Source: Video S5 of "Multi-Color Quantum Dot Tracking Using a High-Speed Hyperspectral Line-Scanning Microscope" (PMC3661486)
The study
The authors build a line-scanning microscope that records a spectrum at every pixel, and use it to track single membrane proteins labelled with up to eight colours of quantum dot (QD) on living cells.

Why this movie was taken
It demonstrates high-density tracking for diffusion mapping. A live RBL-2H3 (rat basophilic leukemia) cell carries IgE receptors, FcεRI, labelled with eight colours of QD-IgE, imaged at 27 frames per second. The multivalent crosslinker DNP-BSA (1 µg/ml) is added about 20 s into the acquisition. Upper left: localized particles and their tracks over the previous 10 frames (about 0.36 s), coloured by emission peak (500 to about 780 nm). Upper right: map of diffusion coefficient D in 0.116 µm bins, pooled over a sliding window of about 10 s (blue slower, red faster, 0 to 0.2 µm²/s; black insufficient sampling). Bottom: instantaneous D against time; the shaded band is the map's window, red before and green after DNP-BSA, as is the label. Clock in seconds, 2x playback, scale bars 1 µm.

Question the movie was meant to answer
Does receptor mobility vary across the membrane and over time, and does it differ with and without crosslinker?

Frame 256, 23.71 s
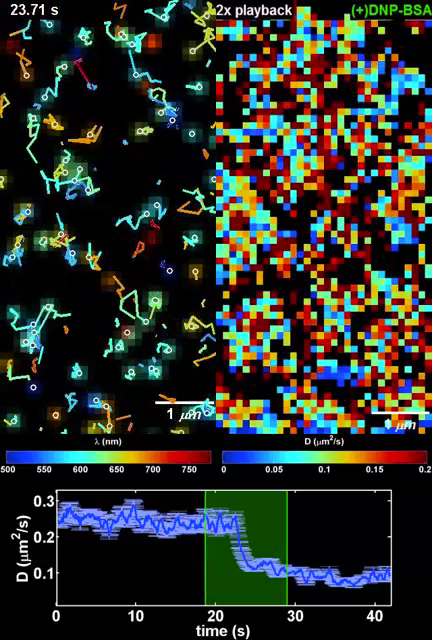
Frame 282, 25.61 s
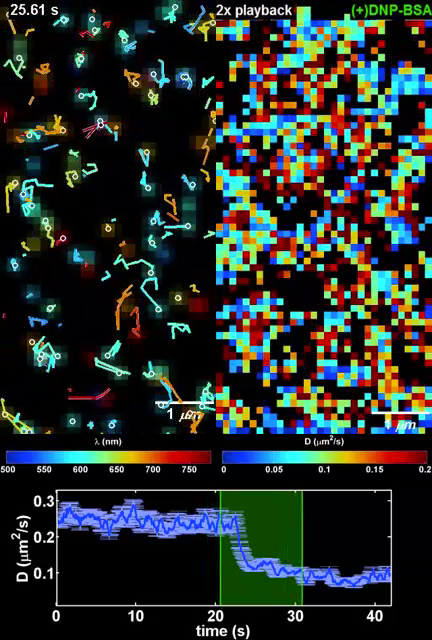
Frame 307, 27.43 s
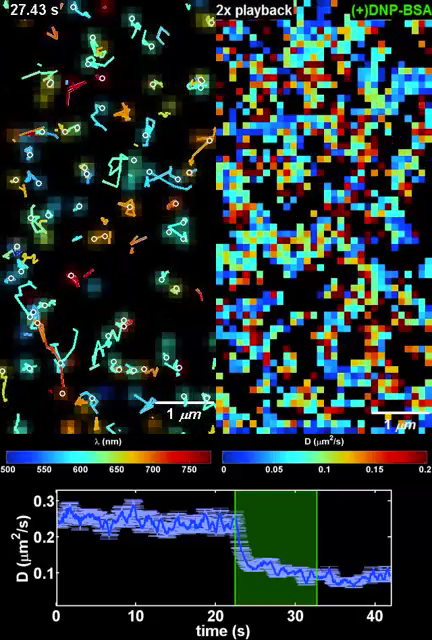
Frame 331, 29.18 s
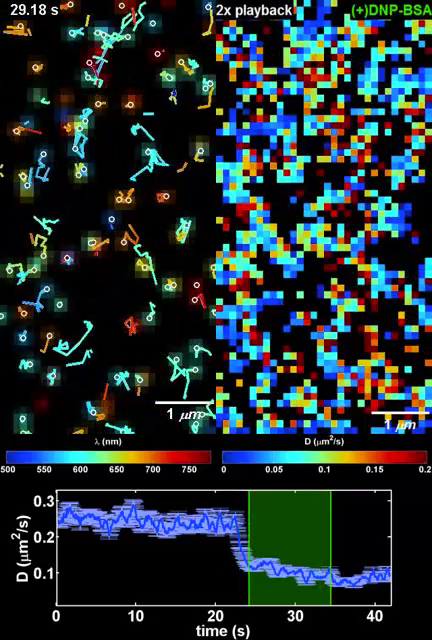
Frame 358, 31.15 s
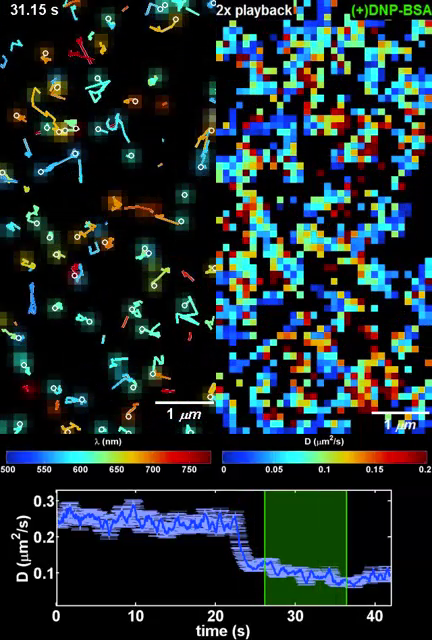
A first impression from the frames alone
A fast island sits within slow bins and recurs at nearly the same site for many seconds. Seen: a small group of bins near the D ceiling is bordered by slow and intermediate bins in frames 249-298, and a fast group lies at nearly the same site, within about 0.2 µm, in frames 331-435. Windows at frame 249 (about 18-28.5 s) and frame 397 (about 29-39 s) do not overlap. The early version may contain pre-fall data, but the later one cannot. Inference: it could be a membrane patch where receptors escape crosslinking or attachment. It could also be an artefact: two held same-colour receptors on either side, wrongly linked, would put large false jumps in the bins between them.

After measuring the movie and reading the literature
Fast map island rests on two dot tracks
A patch that looks fast on a receptor mobility map after crosslinking draws about two thirds of its late jumps from two same-colour dot tracks that stay put and move no faster than average over 73 ms, so it is poor evidence for a membrane zone where receptors stay free, though why its bins read fast was not reproduced.

The question is whether a small fast spot on this RBL cell's diffusion map marks membrane where IgE receptors escape the arrest caused by crosslinker. Two tests that would settle it failed or could not be run: I did not reproduce the hot bins' values, and the authors' link list is not available.

The spot is there, loosely. Decoded bins are fast at left mid-height in frames 249 and 397, whose data windows do not overlap. At a 0.15 cut no bin is shared and the centre moves about 0.23 µm; a slightly lower cut gives two shared bins. At frame 249 the site is no faster than the map; from about 331 it is, near 0.11 against 0.08 µm²/s. Faster places exist in the late maps, and an equally fast neighbourhood arises in 28-71% of shuffles, although fast bins clump more than chance across the field. Weak persistence between windows is equal before crosslinker.

Late in the movie two 627-nm tracks, perhaps one dot, supply 85 of 126 jumps in the box. They stay in a zone with a radius of gyration of 0.11-0.17 µm, step back on themselves, and are ordinary at 73 ms (45th and 57th percentile of 116 tracks), while the map bins they visit rank at the 96th-98th. This speaks against free receptors. But a third 627-nm track at the site, 10 steps long, is fast (98th percentile), so the rule holds for 2 of 3.

The mechanism is not settled. Single-frame steps rebuilt from drawn trails give D 0.09-0.10, not 0.15-0.20, and not above the other rebuilt tracks. Squared displacement fails to grow from 36 to 73 ms, but so it does in 6 of 11 rebuilt tracks, so noise must play a part. The map's D implies more displacement in 36 ms than these tracks show in 73 ms. Few jumps per bin (relative error N^-1/2), other dots, localization error and wrong links could fill that gap. Same-colour dots do share the site and some long links are drawn. Steps over 0.25 µm are 0 of 62 and 3 of 86, counted only among links my tracker accepted. The paper itself documents blink error and poor fits for overlapping similar dots.

The paper discusses no such island, and Fig 7C by eye does not match the movie. The escape-zone reading is not supported. A footprint of two confined tracks is the likeliest account, at about even odds; a biological cage is untested.

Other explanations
(1) Wrong links between same-colour dots (reader's artefact), about 22% as main cause. The decisive test, the authors' own link list, cannot be run: it is not in the movie. FOR: two or more 613-632 nm localizations share the slightly enlarged box in 36 of 61 frames (305-365) and 56 of 70 (366-435); long lines to a second green dot about 0.5 µm away appear at frames 359-365; the reader's own refuting condition, fast values vanishing under stricter linking, is met at 73 ms though at a different lag; track 3852's positions slightly prefer two Gaussians (BIC difference 5). AGAINST: rebuilt steps over 0.25 µm are 0 of 62 (3852) and 3 of 86 (4172), but this counts only links my tracker accepted, and 4 of 35 for 3852 stayed unsolved; the five largest of 126 steps carry 26% of summed squared displacement; 4172 prefers one Gaussian.
(2) Localization error, about 17% as main cause and likely a contributor. The paper reports blink error in the scan direction (about 0.2-0.4 pixel, more when dim; Fig S13) and 58-67% divergent fits for two dots 60 nm apart and 0-5 nm apart in spectrum (Fig S10D). AGAINST as sole cause: isolated same-colour tracks reach D 0.008-0.012; site steps are near isotropic (75 x 84 and 95 x 80 nm), an inconclusive test because the scan axis was not verified.
(3) A patch where receptors escape crosslinking or attachment, about 8%. FOR: track 3561 is fast; the box is 8% (gate 25) or 24% (gate 18) above the field at 73 ms. AGAINST: the two main tracks remain for seconds at average 73-ms mobility.
(4) Pre-drop data, about 3% for the whole finding: possible in frames 249-298, impossible after about 324.

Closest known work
Nearest opened: PMC3661486 (source; same data). It reports the global fall in D, and in a GFP-actin experiment a dimer at 0.004 vs monomers at 0.044 µm²/s and a monomer changing from relatively immobile to mobile; no fast island. PMC4608688 (opened, passages): LFA-1 tracks; ignoring localization accuracy inflates D and creates false heterogeneity, and confinement lowers MSD growth; same caution, different receptor, per-track rather than map. PMC11503779 (opened, passages): high-density QD maps of three other receptors on dendritic cells; maps localizations rather than D, no IgE crosslinking. PMC6226389 (abstract only): hidden Markov detection of confinement in tracks. Left as new: only the reading of this one patch; no new biology is claimed. Six searches, not exhaustive, found no persistent fast FcεRI patch after DNP-BSA.

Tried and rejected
Rebuilding the map to certify bins: correlation too weak (0.14-0.27). Track D depends on the gate: whole-field D near frame 397 is 0.051 (gate 25) or 0.037 (gate 18); the box is 0.055 or 0.046. A confined-jitter simulation gave about 7 fast bins but with overall D 0.16, above the measured site value, so it is not evidence. Step anisotropy was uninformative. The 11 trail-rebuilt tracks were hand-picked, not a random sample. The glass movie was viewed, not measured. Fig 7C was not compared numerically.

